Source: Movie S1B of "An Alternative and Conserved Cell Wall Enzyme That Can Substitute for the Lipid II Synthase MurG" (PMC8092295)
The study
The authors work with alpha, a K. viridifaciens L-form lineage (L-forms are cells that can proliferate without a cell wall) obtained earlier by exposing the wild type to high levels of penicillin and lysozyme. They characterise its growth on different media, then use it to delete genes for cell wall synthesis and polar growth and test what those genes do.

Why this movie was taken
It is part of the basic description of alpha, before any gene is deleted. Mycelium (a network of branching hyphae) of alpha, grown on MYM medium without high osmolytes, was transferred to LPMA agar, which contains high levels of sucrose. Single panel, greyscale transmitted light, apparently bright field; no fluorescent marker. The printed clock runs from 0 to 1420 min over 143 frames, which works out at about 10 min per frame. Scale bar 5 µm.

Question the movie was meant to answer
How do the hyphae of alpha grow and change in form after transfer to high-sucrose medium, and where along them do any changes occur?

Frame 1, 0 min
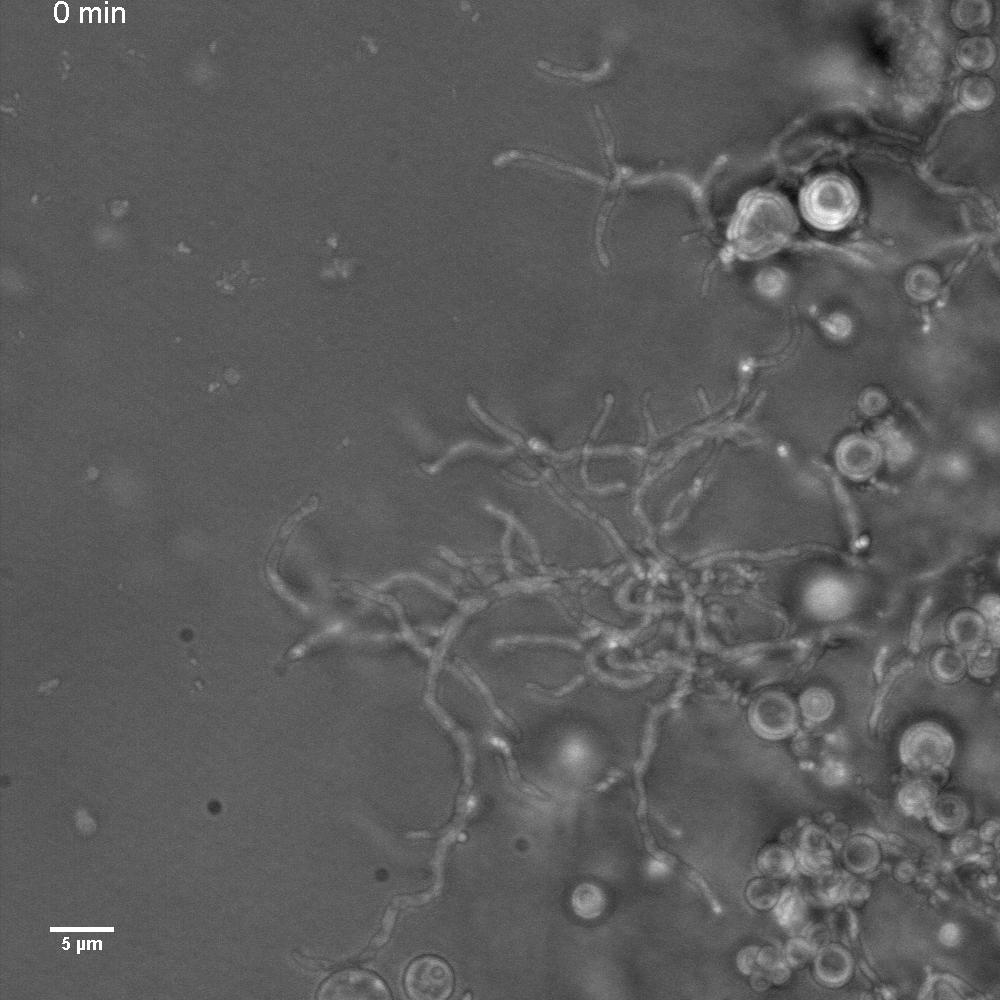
Alpha is growing here in both of its forms at once: a walled, branching mycelium beside round cells that are probably wall-deficient. In filamentous actinobacteria, a hypha normally lengthens only at its tip, where the polar protein DivIVA helps recruit the machinery that inserts new peptidoglycan. Branches arise when new tips are set up along the side wall. The older wall behind the tip keeps the tube in shape against turgor.

Alpha can also proliferate without that wall, but a wall-less cell survives only if the medium balances its internal osmotic pressure. MYM lacks that protection and so favours walled growth, whereas the sucrose in LPMA makes wall loss survivable. The movie tests whether the hyphae keep extending after this shift or give up their shape, and whether any change starts at tips, branches or older segments.

At clock 0 the hyphae are slender tubes about 1 µm wide, radiating from a dense tangle with many free tips, and most keep an even calibre. Spheres of roughly 2–6 µm already sit singly and in clusters around the mycelium, some containing smaller round bodies. One frame cannot show where they came from; they may have been released before filming began. Contrast here reports shape, not wall content.

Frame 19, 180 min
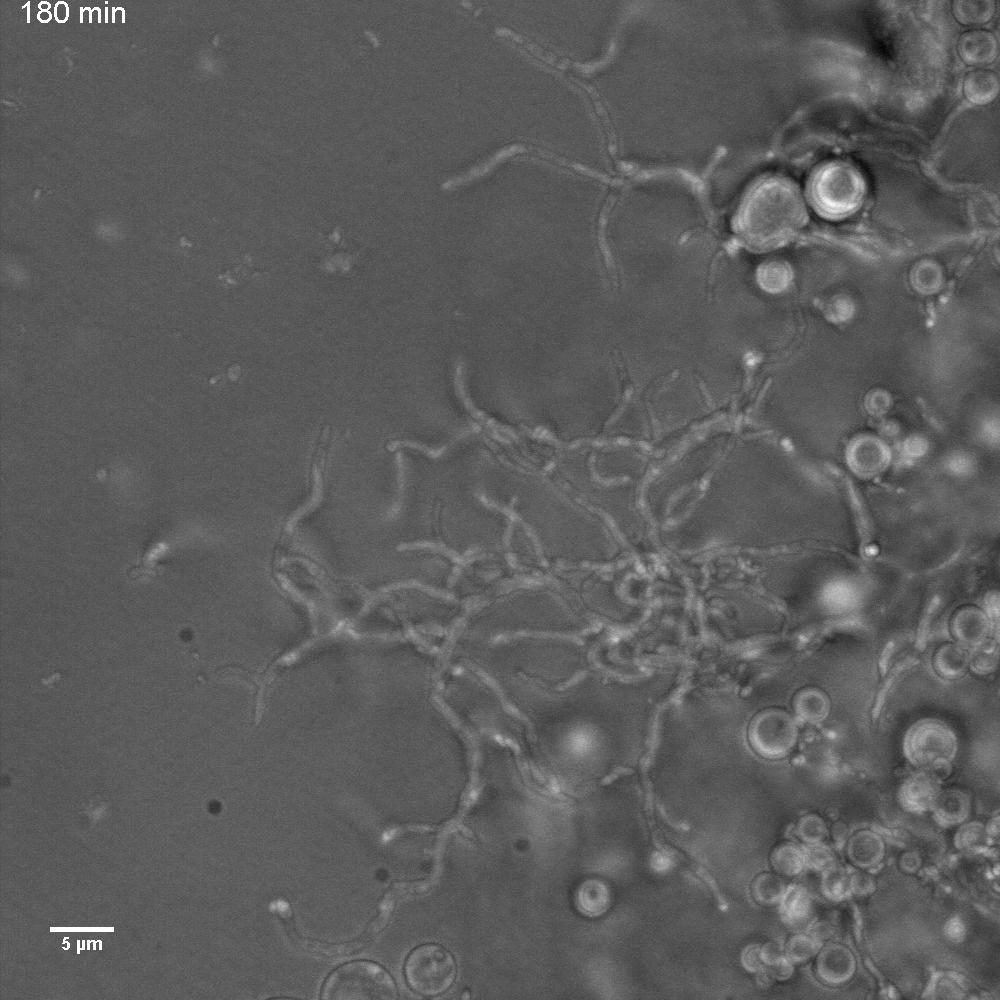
The mycelium is still growing as a walled filament three hours after imaging began, so high sucrose has not made the hyphae give up their tubular form. Growth shows mainly at free ends facing open agar. Several tips around the edge have advanced about 3–6 µm, roughly 1–2 µm per hour, while older segments keep their course and calibre. This fits polar wall synthesis: the tip inserts new peptidoglycan while the side wall behind it resists turgor.

New short branches also appear, including near the left-hand leading tips, so the mycelium is still setting up new growth sites. Growth is uneven, though; the tip at the lower end of the tangle has barely moved, perhaps because its wall machinery is less active.

No hypha visibly releases a sphere. One lower-left tip ends in a small bright knob that could be early swelling, but focus could also produce it. The existing spheres mostly shift position, with no clear proliferation, so their origin remains open.

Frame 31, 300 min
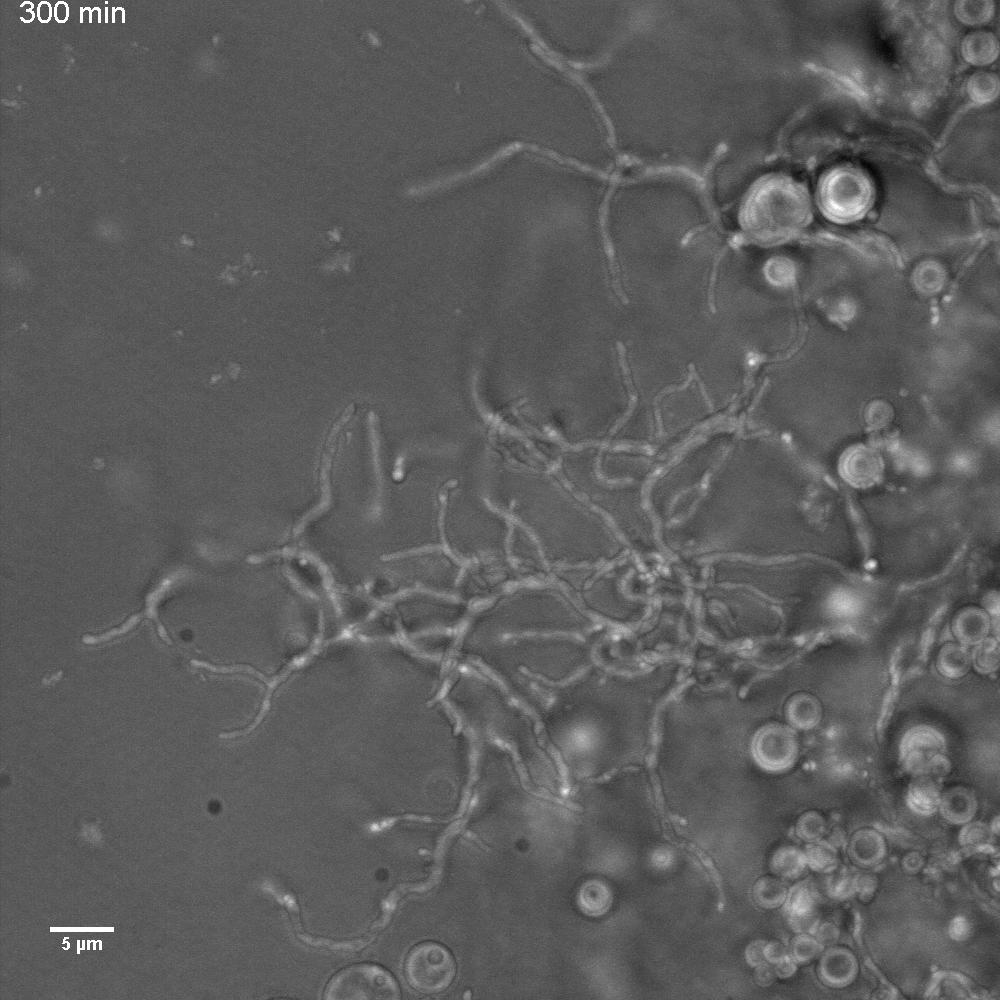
[clock 300 min] Five hours in, alpha is still spending its growth on walled tips. A branched hypha beyond the left edge, only a short piece of it sharp at 180 min, now reaches about 6 µm farther out with a fork behind its tip, though part of that gain is probably the hypha coming into focus. Nearby tips and the upper leading tip advanced about 2–3 µm, and inner branches lengthened a little, so new wall is still being added at many ends.

The lower-left tip has grown past its bright knob, which argues against the early swelling I suggested. The tip at the lower end of the tangle remains stalled, so growth sites differ lastingly in activity.

One hyphal segment on the right is spindle-shaped and wider than its neighbours, with a bright body at its end. It was already broad at 180 min, and no sphere leaves it, so it is only a candidate for weakened side wall. The spheres show no clear division.

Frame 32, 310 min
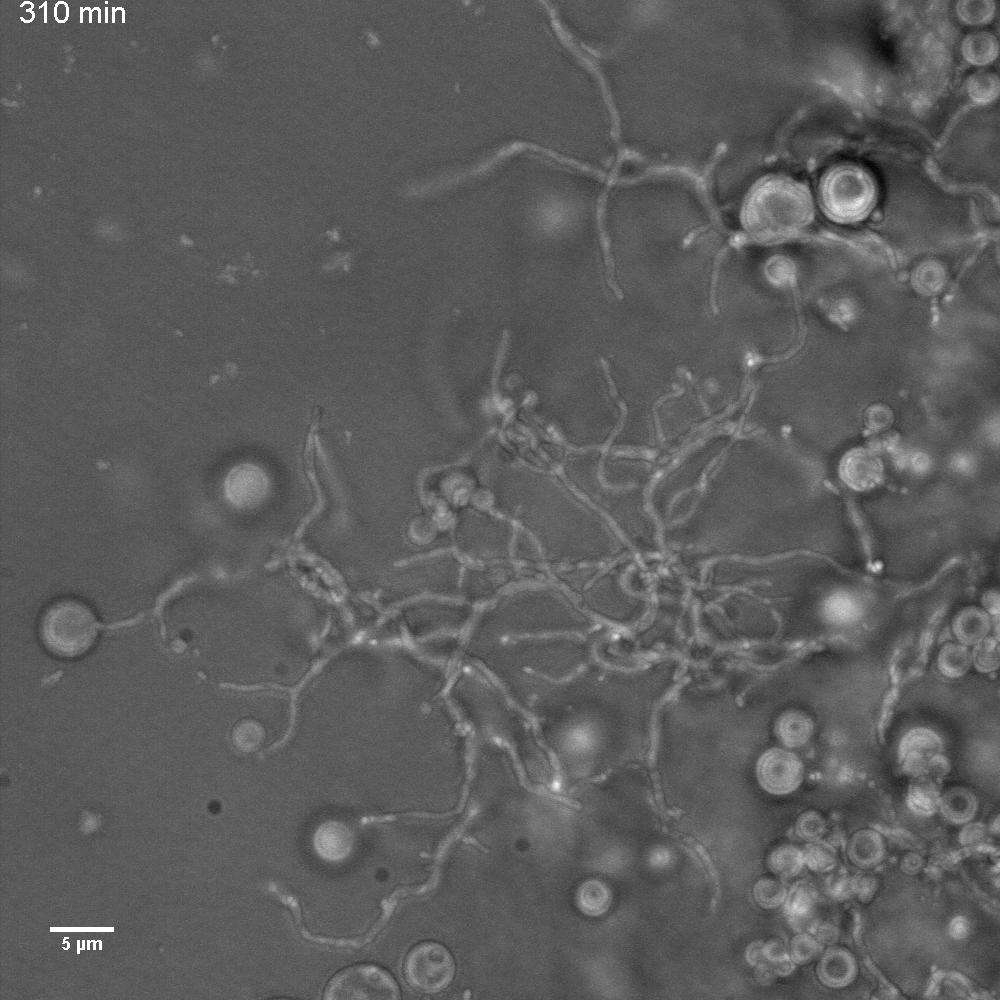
Alpha's mycelium abruptly gives up wall-confined growth at many sites, extruding cell contents as spheres within a single 10-minute interval. The far-left leading tip, a bare tube at 300 min, now carries a sphere about 4.5 µm wide, still joined to the hypha. Spheres of about 2.5–4 µm lie beside other left-side tips, a cluster sits where a small upward branch ended, and smaller bodies appear at short branches on the upper side of the tangle. Several sphere-bearing hyphae look thinner, and one fork has pulled back about 2 µm, which favours extrusion over drifting cells.

Hyphae also change behind their tips: near the left end, a smooth loop of hypha becomes a packed row of small round bodies, and bodies emerge at the upper-left knot.

Tip extension at 1–2 µm per hour could not build these spheres so fast. Probably the wall yielded and turgor pushed out membrane-bound cytoplasm; in K. viridifaciens germlings under high osmolytes, wall-deficient cells are likewise extruded from tips (PMC6279842). The near-synchrony suggests a shared trigger, though none is visible. The stalled lower tip and the spindle-shaped segment release nothing. Whether the spheres are viable or wall-less remains unknown.

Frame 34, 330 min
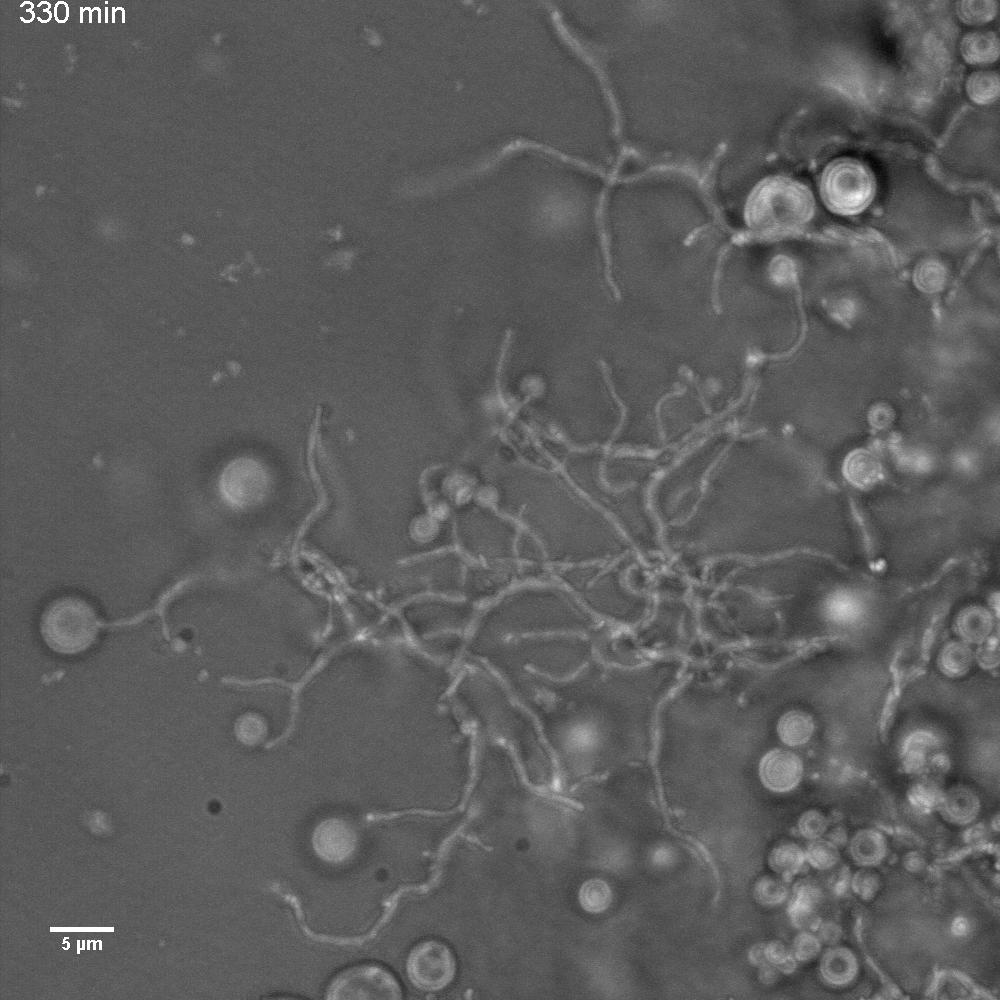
Alpha's burst of extrusion gives way to a quieter phase in which the released spheres stay intact. The far-left sphere remains joined to its hypha at about 4.5–5 µm wide, and the cluster on the small upward branch keeps its members. Holding together for 20 minutes suggests that their membranes are sealed and the sucrose is balancing them osmotically, though it does not prove viability. Most of their volume therefore arrived in the first rapid event.

A few still seem to enlarge slightly. One small sphere at the upper-left knot of hyphae swells from roughly 1.5 to 2 µm and now stands clear of the filaments, probably through water uptake or continued cytoplasmic flow; for the larger spheres, defocus could explain the gain. A small granular body also appears beside an inner hypha, possibly leaked contents.

No tip clearly advances, so polar growth may have paused, but 20 minutes at the earlier rate would add only about 0.3–0.7 µm.

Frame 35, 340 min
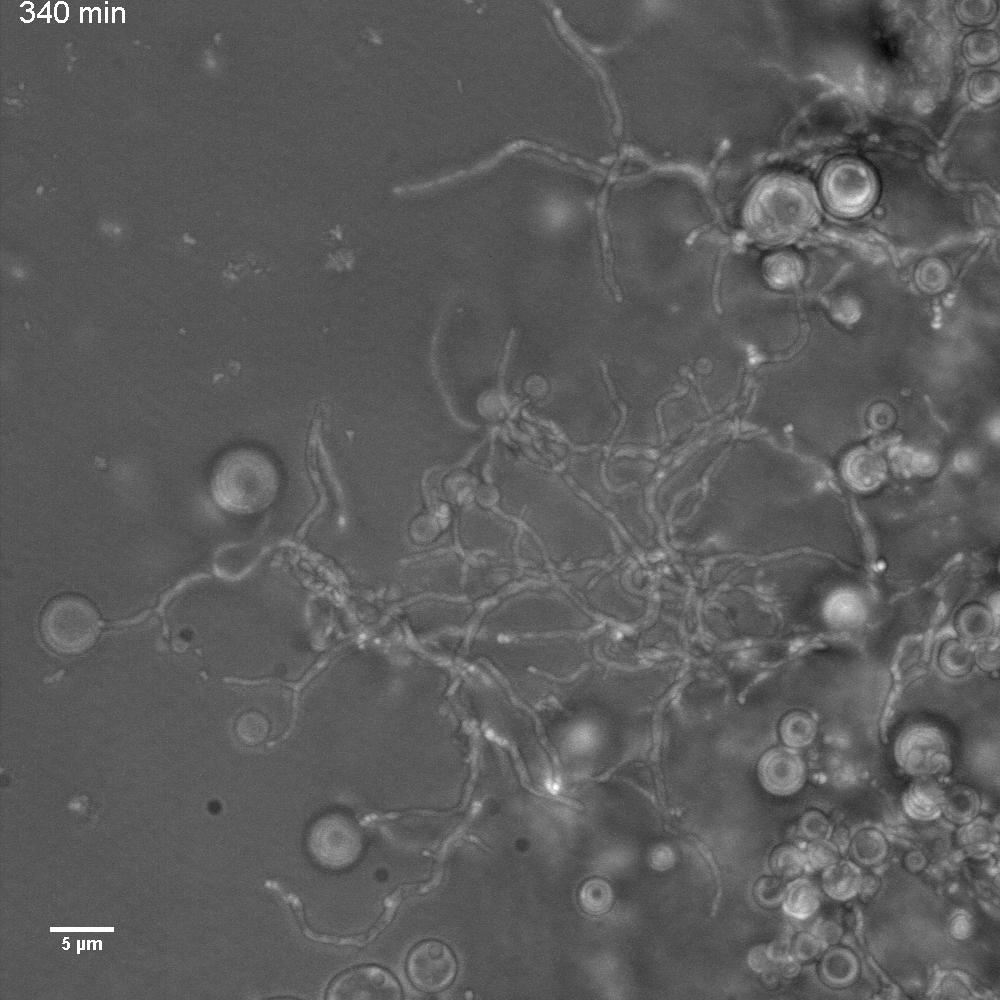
Alpha's system is largely holding steady over these 10 minutes. Most of the apparent change comes from a shift in focal plane, which brings previously blurred hyphae and spheres into view rather than showing new growth.

The new view helps with anatomy. The far-left sphere's hypha now traces back through a loop into the mycelium, and the sphere stays joined at about 4.5–5 µm. This supports its origin from that hypha, probably with the membrane still sealed at the junction. A sphere of about 2 µm also sits among the filaments at the upper-left knot, so extrusion may occur behind tips as well; it was already there as a blur. Its neighbour has stopped enlarging.

Long tips end where they did before, though at the earlier rate only 0.2–0.3 µm of extension was expected. Focus alone can apparently enlarge blurred spheres, so the slight swelling at 330 min is less certain. The burst at 310 min is not in doubt on this account, because several ends that bore spheres then had been sharp, bare tubes 10 minutes earlier.

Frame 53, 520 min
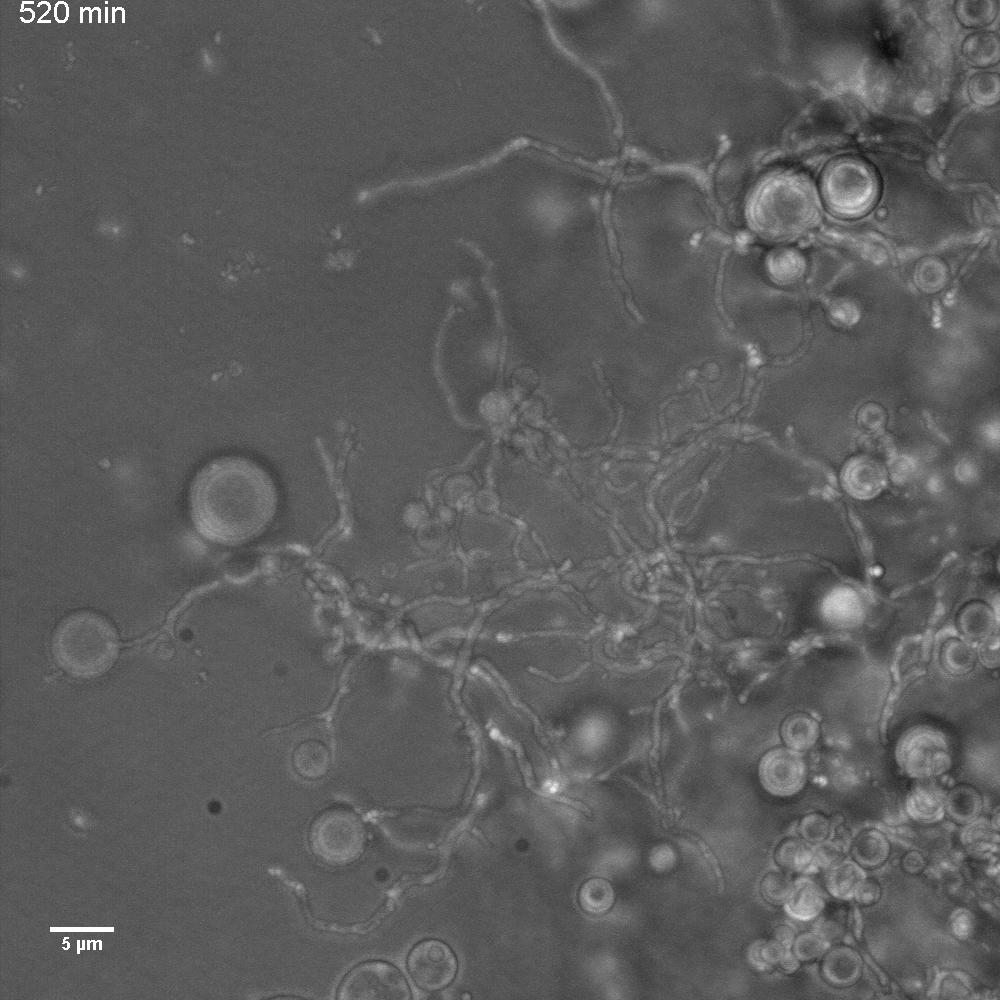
Alpha now runs both growth modes side by side: some tips still extend as walled tubes, while the sphere above the looped hypha enlarges without tubular shape. It widens from about 5.2 to 6.7 µm, roughly doubling in volume, mostly in the first 60–90 minutes before levelling off. Its surface must grow about 1.7-fold, and lipid bilayers stretch only a few percent, so water uptake alone is unlikely; probably new lipid or membrane flowing from a hypha feeds it. The plateau may mean that supply is running out.

The far-left sphere gains only about 0.5 µm and stays joined to its hypha; other spheres by the left-side tips barely change, and none clearly divides.

The upper leading tip and a lower side branch advance about 2.5–3 µm, and a hypha at the upper-left knot roughly 7 µm, though focus may contribute. Sphere-bearing hyphae bend but do not visibly lengthen, perhaps having lost tip polarity. My 330 min suggestions of paused polar growth and mostly completed swelling therefore do not hold generally.

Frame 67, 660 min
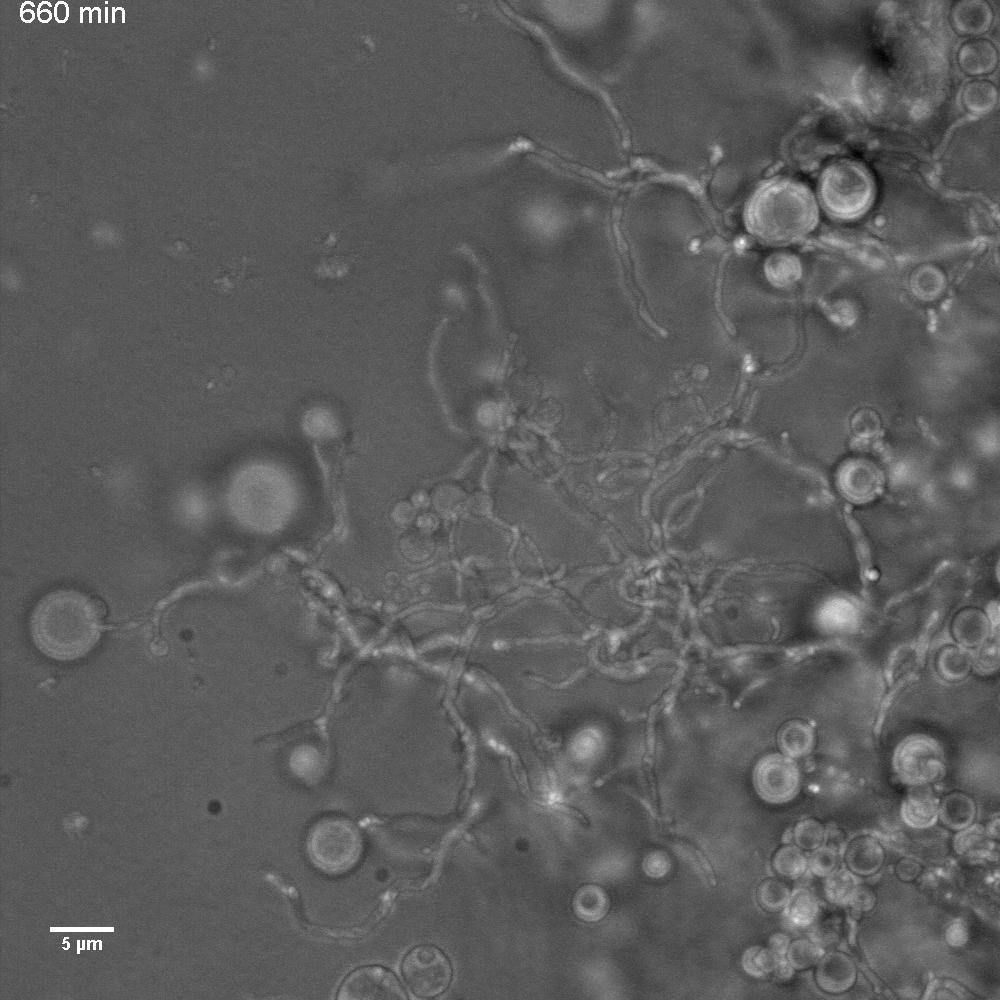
Alpha's mycelium is still converting growing ends into spheres, and this time one release is isolated rather than part of a burst. At 520 min the paired upward branches near the large sphere ended as thin tubes; within 20 minutes one of them bore a round body about 2.5-3 µm wide, which then changed little. A sphere that size holds as much volume as roughly 10-18 µm of a 1 µm hypha, so one tip cannot have supplied it alone. Probably the tip wall yielded and turgor drove cytoplasm and membrane out from farther back, with some water uptake. Its lone timing suggests each tip fails when its own wall weakens, so a single shared trigger, as I proposed at 310 min, is not sufficient.

The far-left sphere stays joined to its hypha at about 5.5 µm and now shows a small bulge near the junction, possibly a bud, though an overlapping vesicle is equally plausible. The large sphere's apparent shrinkage is defocus. Tips that remain sharp advance about 1 µm at most, so polar growth is slow there, and no sphere clearly divides.

